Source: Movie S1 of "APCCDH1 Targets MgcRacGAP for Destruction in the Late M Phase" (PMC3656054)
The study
MgcRacGAP is a GTPase-activating protein that regulates the Rho family GTPases RhoA, Rac1 and Cdc42 and is needed for cytokinesis. The authors study how the amount of this protein is controlled in cultured mammalian cells.

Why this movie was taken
To follow MgcRacGAP protein in single living cells alongside a cell cycle indicator. Mouse NIH3T3 fibroblasts carry retrovirally introduced MgcRacGAP fused to mVenus and the two Fucci2.1 probes. Left panel: the Fucci probes over a grey transmitted-light image, AmCyan-hGeminin(1/110) (cyan, marks S/G2/M) and mCherry-hCdt1(30/120) (red, marks G1). Right panel: the same field with MgcRacGAP-mVenus (shown green). No drug or synchronisation is mentioned for this movie. Olympus LCV incubator microscope, 40x objective, one image every 30 min. The printed clock ends at 006:23:46, which fits days:hours:minutes (about 168 h). No scale bar is given.

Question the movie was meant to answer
Does the MgcRacGAP-mVenus signal in a cell vary over time, and how does it relate to the cell cycle phase shown by the Fucci probes?

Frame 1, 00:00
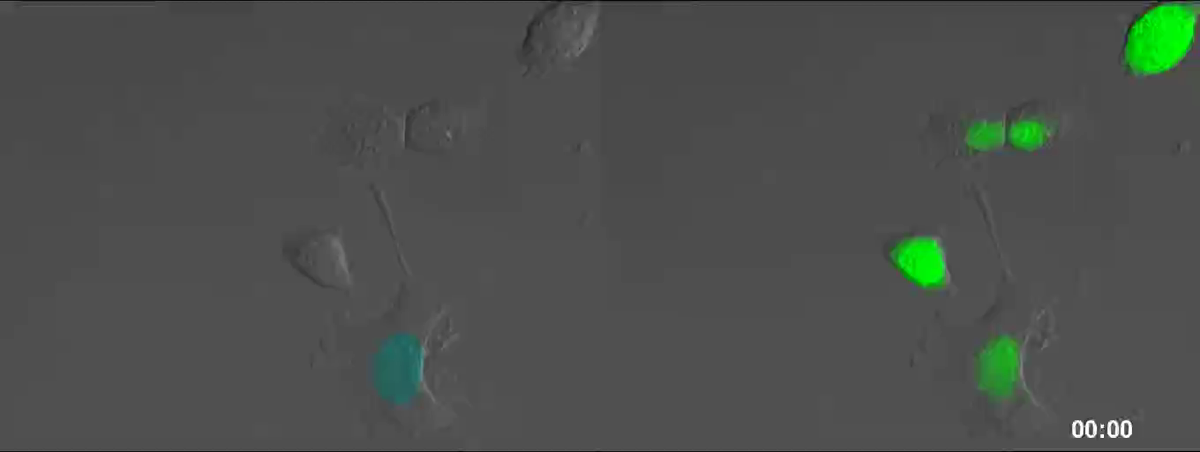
These NIH3T3 fibroblasts carry MgcRacGAP-mVenus, so each cell's signal reports how much of the fusion it holds. In other work, MgcRacGAP pairs with the kinesin MKLP1 as centralspindlin, bundles midzone microtubules and recruits Ect2 to activate RhoA for furrowing; in interphase much of it is nuclear. The Fucci probes report ubiquitin ligase activity: APC/C destroys the geminin fragment from late mitosis through G1, and SCF-Skp2 removes the Cdt1 fragment in S/G2. Because a retrovirus supplies the fusion, cycle-linked swings in its level would hint at regulated protein stability rather than native transcription, though synthesis could still vary.

The cells start out of step. The large spread fibroblast is in S, G2 or early M, probably S/G2 given its intact oval nucleus: geminin fills that nucleus, with moderate MgcRacGAP alongside. Above it, two small cells abut along a straight boundary with MgcRacGAP in each apparent nucleus and neither Fucci probe visible, which fits sisters in early G1, before Cdt1 builds up; their division was not filmed. Two compact cells hold the most MgcRacGAP, also without Fucci signal. They may be in that same gap, express the probes poorly, or be unhealthy, so their phase is unresolved.

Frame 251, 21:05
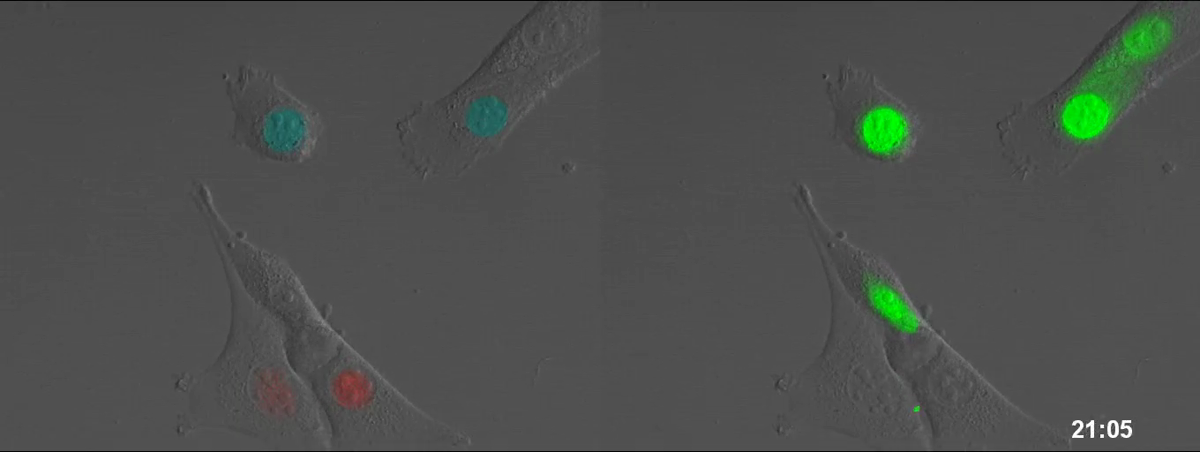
MgcRacGAP falls after division and returns before geminin can be seen. The large geminin-positive fibroblast rounded up at 07:02 with MgcRacGAP high and both proteins spread through the cell, as expected once the nuclear envelope breaks down. By 08:02 geminin was gone while the blebbing bodies still held MgcRacGAP; from 10:32 its two daughters accumulate Cdt1, and their nuclei lose detectable MgcRacGAP. Halving at division cannot explain that, so degradation is likely, with APC/C a candidate. A bright MgcRacGAP dot persists between the daughters, probably a midbody remnant shielded from turnover.

The upper sisters dimmed for about 8 h, supporting early G1, then apparently separated, one moving against the upper-right cell. Each nucleus then brightened strongly for MgcRacGAP about 2 h before geminin appeared, from 08:32 against 10:32 in the first and around 12:33 against 14:33 in the second. In this pair the fusion therefore leads geminin, unless the geminin probe is simply harder to detect. Cdt1 was never evident in them, perhaps from weak expression.

The two formerly compact cells spread but stay Fucci-negative for 21 h, so they probably express the probes weakly rather than sit in early G1.

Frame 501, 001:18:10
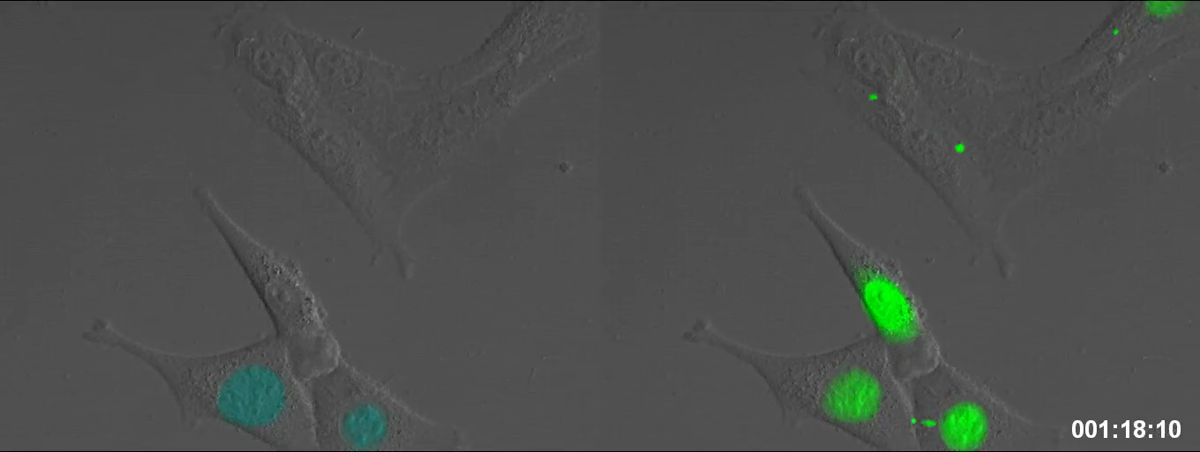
MgcRacGAP now completes the same loop in a second lineage: high through S/G2 and mitosis, then cleared from the daughters. The upper-right geminin-positive cell was rounded at 001:07:37 with both proteins spread throughout and lost geminin by 001:08:08; its upper neighbour followed by 001:09:38, and both apparently divided. Their new nuclei still held dim MgcRacGAP at 001:11:08, which faded below detection by 001:18:10. Its removal thus lags geminin's, suggesting slower or later degradation, though reduced synthesis could contribute. Bright MgcRacGAP dots persist near these daughters, again probably midbody remnants.

The lower sisters show the return, in opposite orders. The left swapped Cdt1 for geminin at about 001:05:07, and MgcRacGAP became visible only from about 001:10:08. The right gained MgcRacGAP from about 001:12:09 while it still held Cdt1, and geminin followed about 2 h later. The fusion can therefore begin to accumulate in late G1 or only after S entry, which argues against one fixed order, although unequal detection limits could widen the gaps. Their Fucci-negative neighbour also brightened, perhaps cycling unseen.

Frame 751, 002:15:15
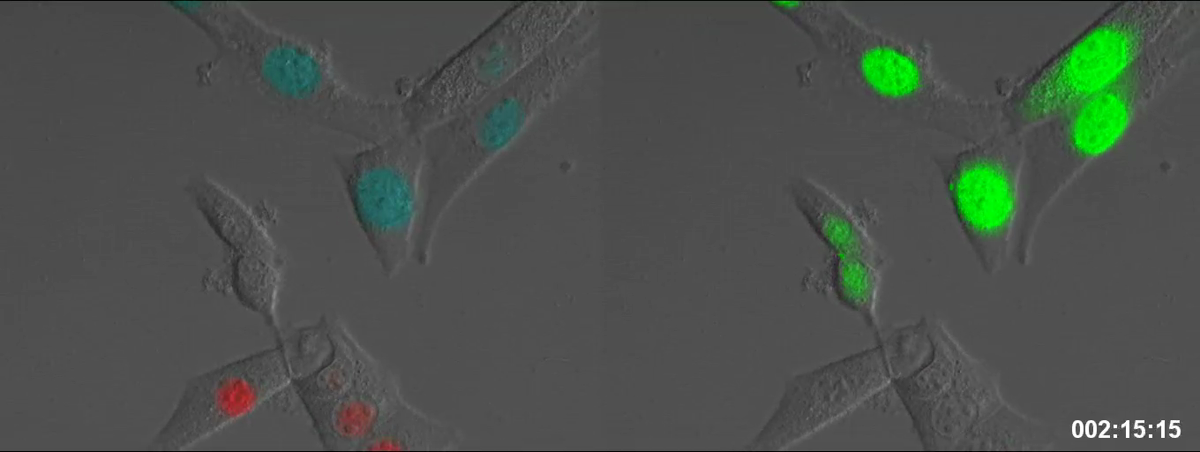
MgcRacGAP is cleared after two more divisions while the upper daughters rebuild it, so its rise and fall recur across generations. The left lower sister rounded at 001:20:11 and lost geminin by 001:20:40; its daughters held only dim MgcRacGAP at 001:21:41 and none detectable by 001:22:11, and Cdt1 appeared in one from about 002:00:41. The right sister lost geminin by 002:07:13 and MgcRacGAP by 002:08:13, leaving rounded cells with a dot, then Cdt1-positive nuclei. Clearance here takes only about 1–1.5 h.

In the upper daughters, MgcRacGAP stays undetectable for roughly 8–10 h, then fills one nucleus from 001:22:41 and the other from 002:01:12. Geminin follows in each about 2.5 h later, so accumulation probably begins near the G1/S transition, before this geminin probe can be seen.

The previously Fucci-negative neighbour shows faint geminin from about 001:22, so its probe is weak rather than absent. It lost geminin as it rounded at 002:06:43, still full of MgcRacGAP, and apparently divided by 002:08:13. Its two small, rough-edged daughters lose MgcRacGAP slowly over 7 h, possibly because overexpression burdens degradation or because they are unhealthy.

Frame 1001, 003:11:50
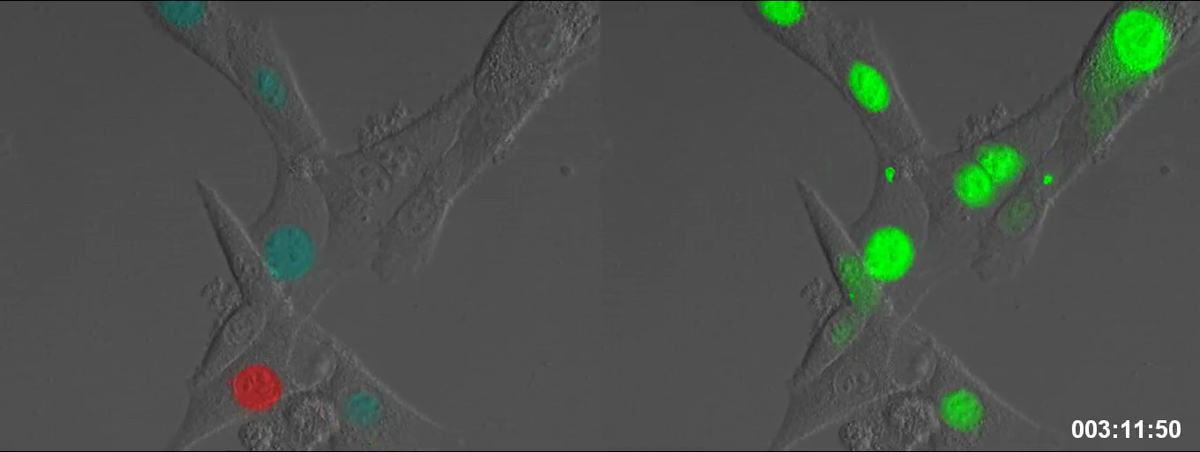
MgcRacGAP clearance follows mitotic exit even where the cell seems not to split. The central cell lost geminin by 002:17:45 and stretched into a ragged dumbbell, but by 002:19:15 two nuclei lay together without a lasting boundary. They dimmed by 002:21:46, stayed low for about 13 h and refilled together from 003:10:50, so the furrow probably failed or regressed, leaving a binucleate cell. Excess MgcRacGAP could be the cause, but that is a guess.

The upper-left cells lost geminin by 002:20:46, then most MgcRacGAP within about 2 h. Their daughters regained MgcRacGAP from 003:03:48, before visible geminin. The lower of the upper-right cells divided by 003:07:19, leaving a dot between dimming daughters.

Below, one Cdt1-positive cell blebs from 002:22:16, rounds up with Cdt1 leaking through it, and disintegrates by 003:00:17, so it dies in G1 without detectable MgcRacGAP. A surviving Cdt1-positive nucleus gained MgcRacGAP from about 003:08:19, before switching to geminin, so accumulation can begin in late G1. Its neighbour kept Cdt1 and stayed MgcRacGAP-negative, consistent with G1 holding the protein low.

The uppermost right cell lost its faint geminin yet kept MgcRacGAP without visibly dividing; its phase is unresolved.

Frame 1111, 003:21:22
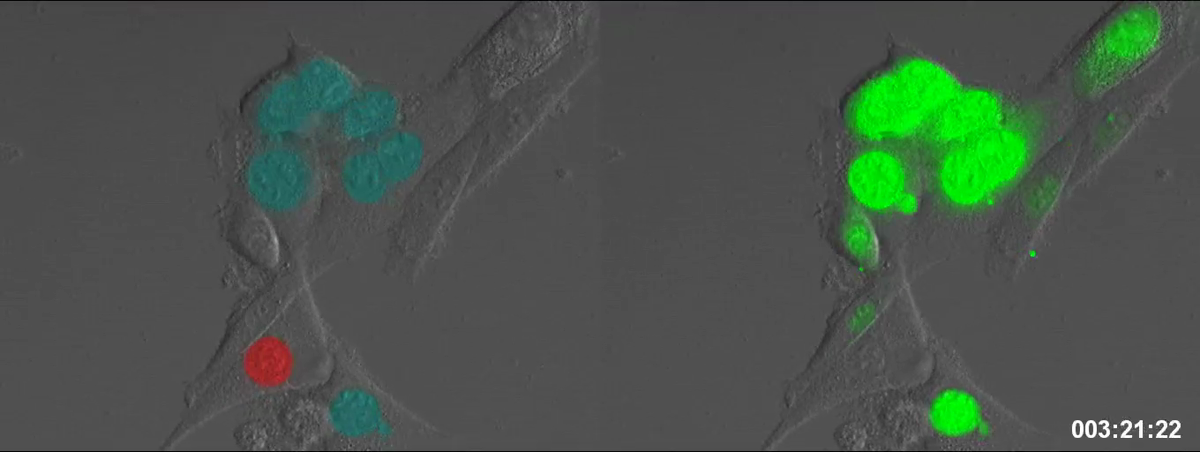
MgcRacGAP keeps accumulating as most of these fibroblasts pass through S/G2. The binucleate cell shows the order best: both nuclei already held MgcRacGAP, but geminin appeared only faintly at 003:13:20 and clearly by 003:16:51. Their matched rise supports a shared cytoplasm, so failed cytokinesis did not stop this cell from apparently re-entering S phase. The upper-left cells migrate in beside it, and their nuclei remain intact, geminin-positive and full of MgcRacGAP. No division is visible, and display saturation hides any further increase.

Below, the neighbours act as a natural comparison. One still holds Cdt1 and no detectable MgcRacGAP, a prolonged G1; the other gains both geminin and MgcRacGAP. A small bud beside its nucleus contains both proteins, possibly a micronucleus.

The uppermost right cell dims mainly by 003:14:50 without visible division, then keeps a partial signal. Slow degradation or reduced synthesis could explain this; its phase remains unresolved. The small Fucci-negative cells also retain dim MgcRacGAP, so clearance there is incomplete.

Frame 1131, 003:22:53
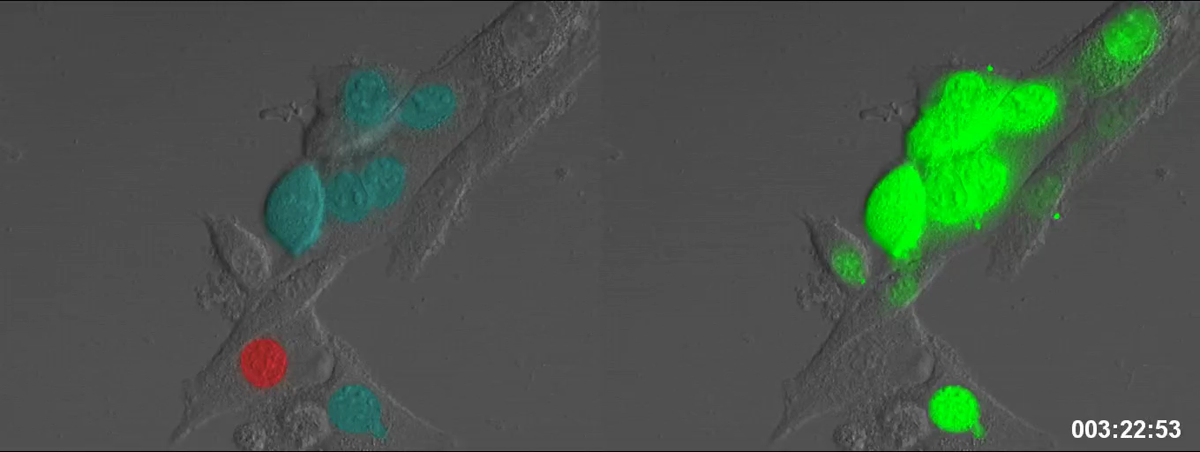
One upper-left fibroblast goes through mitosis and destroys geminin while still holding abundant MgcRacGAP. By 003:21:52 it had rounded up with both proteins filling the cell. At 003:22:22 geminin was gone and its surface was blebbing irregularly, yet MgcRacGAP stayed bright, including an intense bar that may be spindle midzone or furrow protein. This catches the lag noted earlier: APC/C has probably already removed geminin, within one 30 min step, while most MgcRacGAP is spared.

By 003:22:53 the cell has partly respread and left fragments behind. Two daughters cannot be resolved among the overlapping neighbours, so division is unproven. Blebbing is common at mitotic exit, but disturbed cytokinesis or damage could also explain its vigour.

The cell below now rounds into a lens shape with both proteins throughout, probably entering mitosis. The binucleate cell keeps intact, geminin-positive nuclei, so its S/G2 continues. The Cdt1-positive neighbour still lacks detectable MgcRacGAP.

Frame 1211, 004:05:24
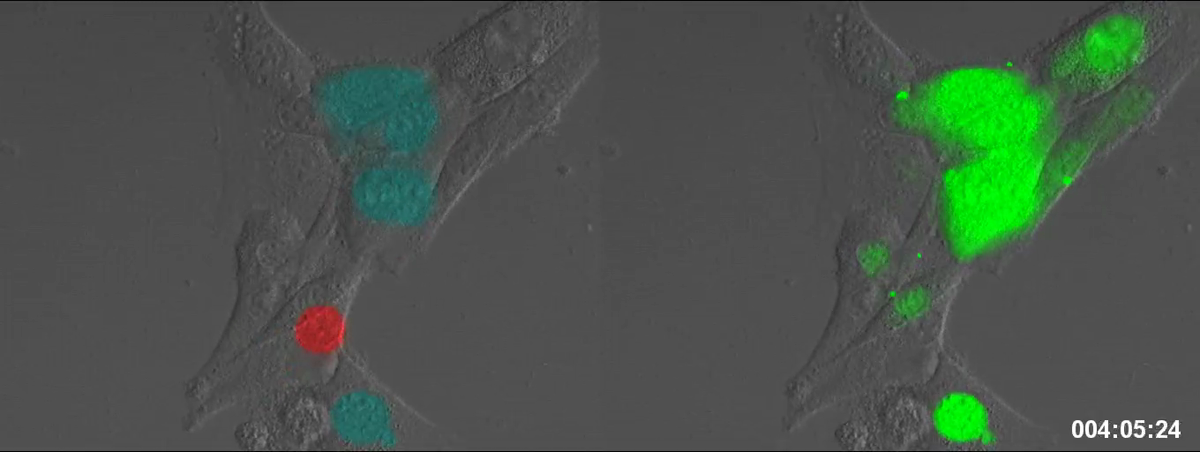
Mitotic exit again leads to MgcRacGAP clearance, this time after a well-resolved division. By 003:23:53 the lens-shaped cell had become two abutting rounded daughters with no geminin but abundant MgcRacGAP. By 004:00:53 the remaining protein sat mainly in small rounded nuclei; it was faint by 004:01:53, and only bright dots persisted nearby by 004:03:24. The fusion therefore disappears over about 2–4 h, too much to be simple dilution, and APC/C-driven degradation remains a likely cause.

The blebbing cell left at least one respreading, geminin-negative cell whose dim MgcRacGAP nucleus also faded. This supports mitotic exit, though I still cannot identify a sister.

Among the remaining geminin-positive cells, the upper one now spreads geminin beyond a nuclear outline, suggesting envelope breakdown beside a still-visible nucleus. The cell below is the binucleate one, its paired nuclei still abutting at 004:04:24. It now contracts with MgcRacGAP throughout, while geminin stays nuclear, so late G2 or early mitosis is a guess. The Cdt1-positive cell still shows no clear MgcRacGAP, as expected if prolonged G1 keeps it low.

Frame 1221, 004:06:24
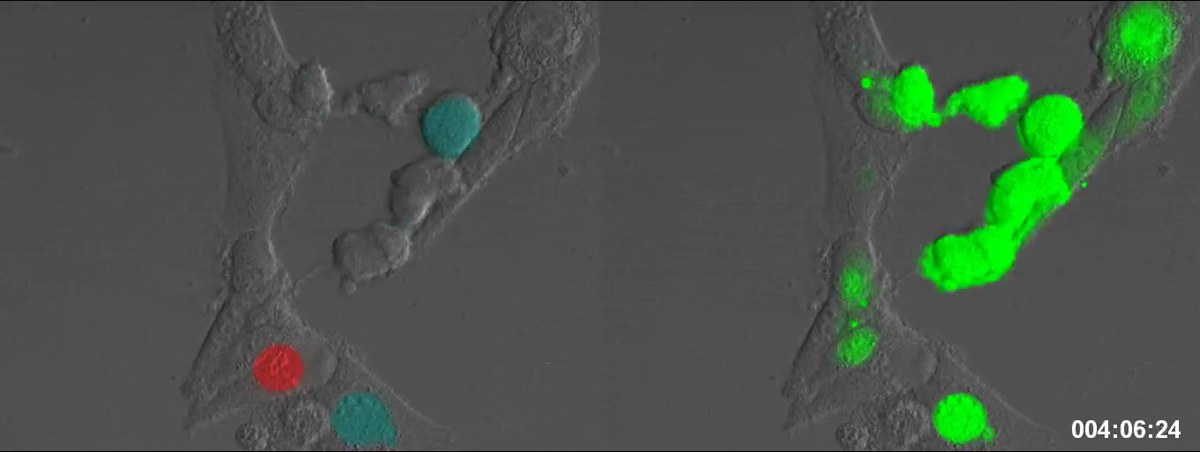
Mitotic exit destroys geminin in two neighbouring fibroblasts while sparing MgcRacGAP, and one of them is the binucleate cell. By 004:05:54 three bodies had contracted and separated, with geminin and MgcRacGAP throughout each, as expected after nuclear envelope breakdown. The binucleate cell rounded as the single lower body, so its two nuclei entered mitosis together; by 004:06:24 it had become two abutting, blebbing bodies with no geminin. Failed cytokinesis therefore did not stop it from cycling back to division, though how its chromosomes were shared cannot be seen.

The round upper-left cell was apparently replaced by two ragged, geminin-negative daughters, while the tapered one probably rounded into the remaining geminin-positive sphere, still before anaphase. All retain bright MgcRacGAP, so geminin loss within one 30 min step fits APC/C activation, with MgcRacGAP cleared later. Saturation could hide partial loss. Recurrent blebbing makes ordinary mitotic exit likelier for the earlier blebbing cell.

The bottom cell stays in S/G2 with both proteins nuclear, and the Cdt1-positive cell still lacks detectable MgcRacGAP.

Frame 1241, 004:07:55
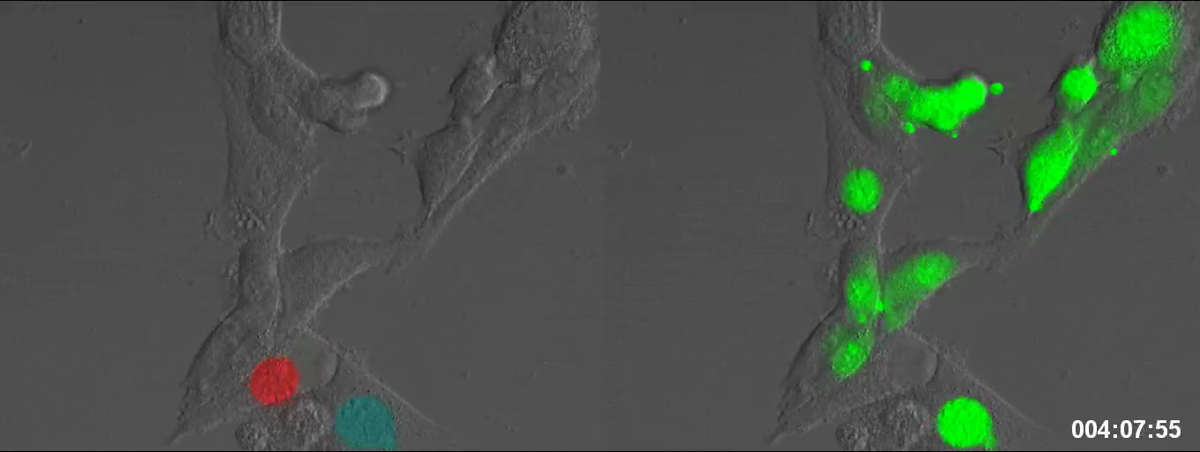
The last mitotic cell here has now lost its geminin, and the post-mitotic fibroblasts are respreading and starting to lose MgcRacGAP out of step. The geminin-positive sphere was geminin-negative and misshapen by 004:06:55, with MgcRacGAP still abundant, so the lag holds again; I cannot pair its daughters with certainty. One lower daughter crawled away, stretched along its neighbours by 004:07:25 and flattened by 004:07:55. Its MgcRacGAP is dimmer and concentrated in the nucleus, as expected if the protein is re-imported once the envelope reforms. Flattening dilutes the signal along the light path, so only part of the dimming may be degradation. The compact upper-left and right cells remain near saturation, and bright MgcRacGAP dots persist around them.

The elongated left fibroblast does the opposite: its nucleus fills with MgcRacGAP over about 1.5 h without visible geminin, so accumulation probably begins near G1/S, before its geminin becomes detectable. The bottom S/G2 cell and the MgcRacGAP-negative Cdt1 cell are unchanged.

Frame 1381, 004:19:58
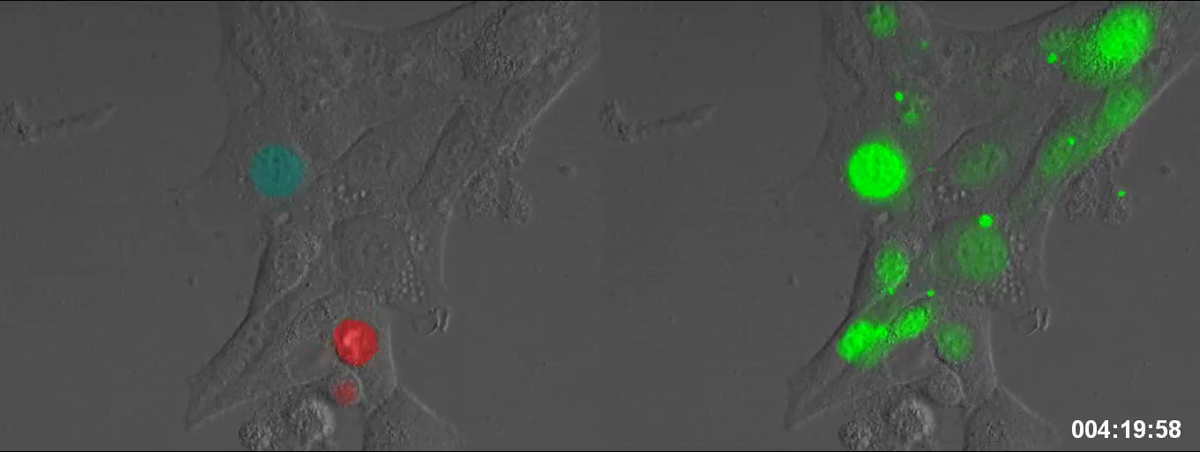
MgcRacGAP rebuilds before geminin in one fibroblast and is cleared after mitosis in another. The elongated left cell, whose nucleus filled first, shows faint geminin by 004:09:55 and clear geminin by 004:11:56. This supports my guess that accumulation starts near G1/S, though unequal detection limits could exaggerate the lead.

The bottom S/G2 cell had rounded by 004:09:25, then held both proteins throughout with a thin tether to a second body. By 004:11:56 geminin was gone, and by 004:13:57 its rounded product held faint Cdt1 and little MgcRacGAP. Cdt1 also appears beneath it at the edge of view, probably marking the sister.

The neighbour that has held Cdt1 since about 002:00:41, nearly three days in G1 or quiescence, finally gains dim nuclear MgcRacGAP between 004:17:58 and 004:19:58 while still holding Cdt1, so the rise can begin before Cdt1 is removed, perhaps as it leaves G1.

The upper post-mitotic cells respread and fade, but several central nuclei keep residual MgcRacGAP. Two lower-left nuclei rebrighten without visible Fucci signal, so their phase is unresolved.

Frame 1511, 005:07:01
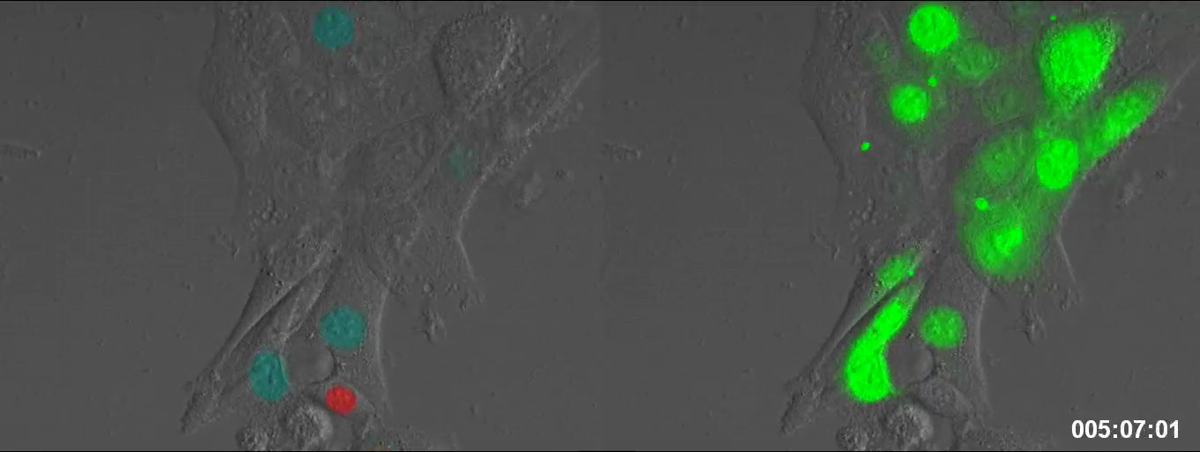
The fibroblasts show both halves of the MgcRacGAP cycle side by side. The left geminin-positive cell rounds at 005:00:29 and divides by 005:00:59 into two ragged bodies that have lost nearly all geminin but are still full of MgcRacGAP. Their respread nuclei are dim by 005:03:00 and essentially undetectable by 005:04:30, with bright dots, probably midbody remnants, persisting nearby. This steep loss again favours degradation over dilution.

The long-lived Cdt1-positive cell swaps Cdt1 for geminin by 004:21:28, about 2 h after its MgcRacGAP became visible, confirming that this rise came in late G1 or at G1/S. The bright lower-left nucleus also gains geminin, resolving its phase as S entry. A right-hand nucleus fills with MgcRacGAP from about 005:03:00, with geminin only faint by 005:07:01, so the fusion leads again, subject to detection limits. The small Cdt1-positive product of the earlier mitosis and a second Cdt1-positive nucleus at the lower edge, probably its sister, stay without detectable MgcRacGAP, as expected in G1.

Two central Fucci-negative cells gain cytoplasmic MgcRacGAP, one with a bright patch over its nucleus. Overexpression or stress is possible, but their phase is unresolved.

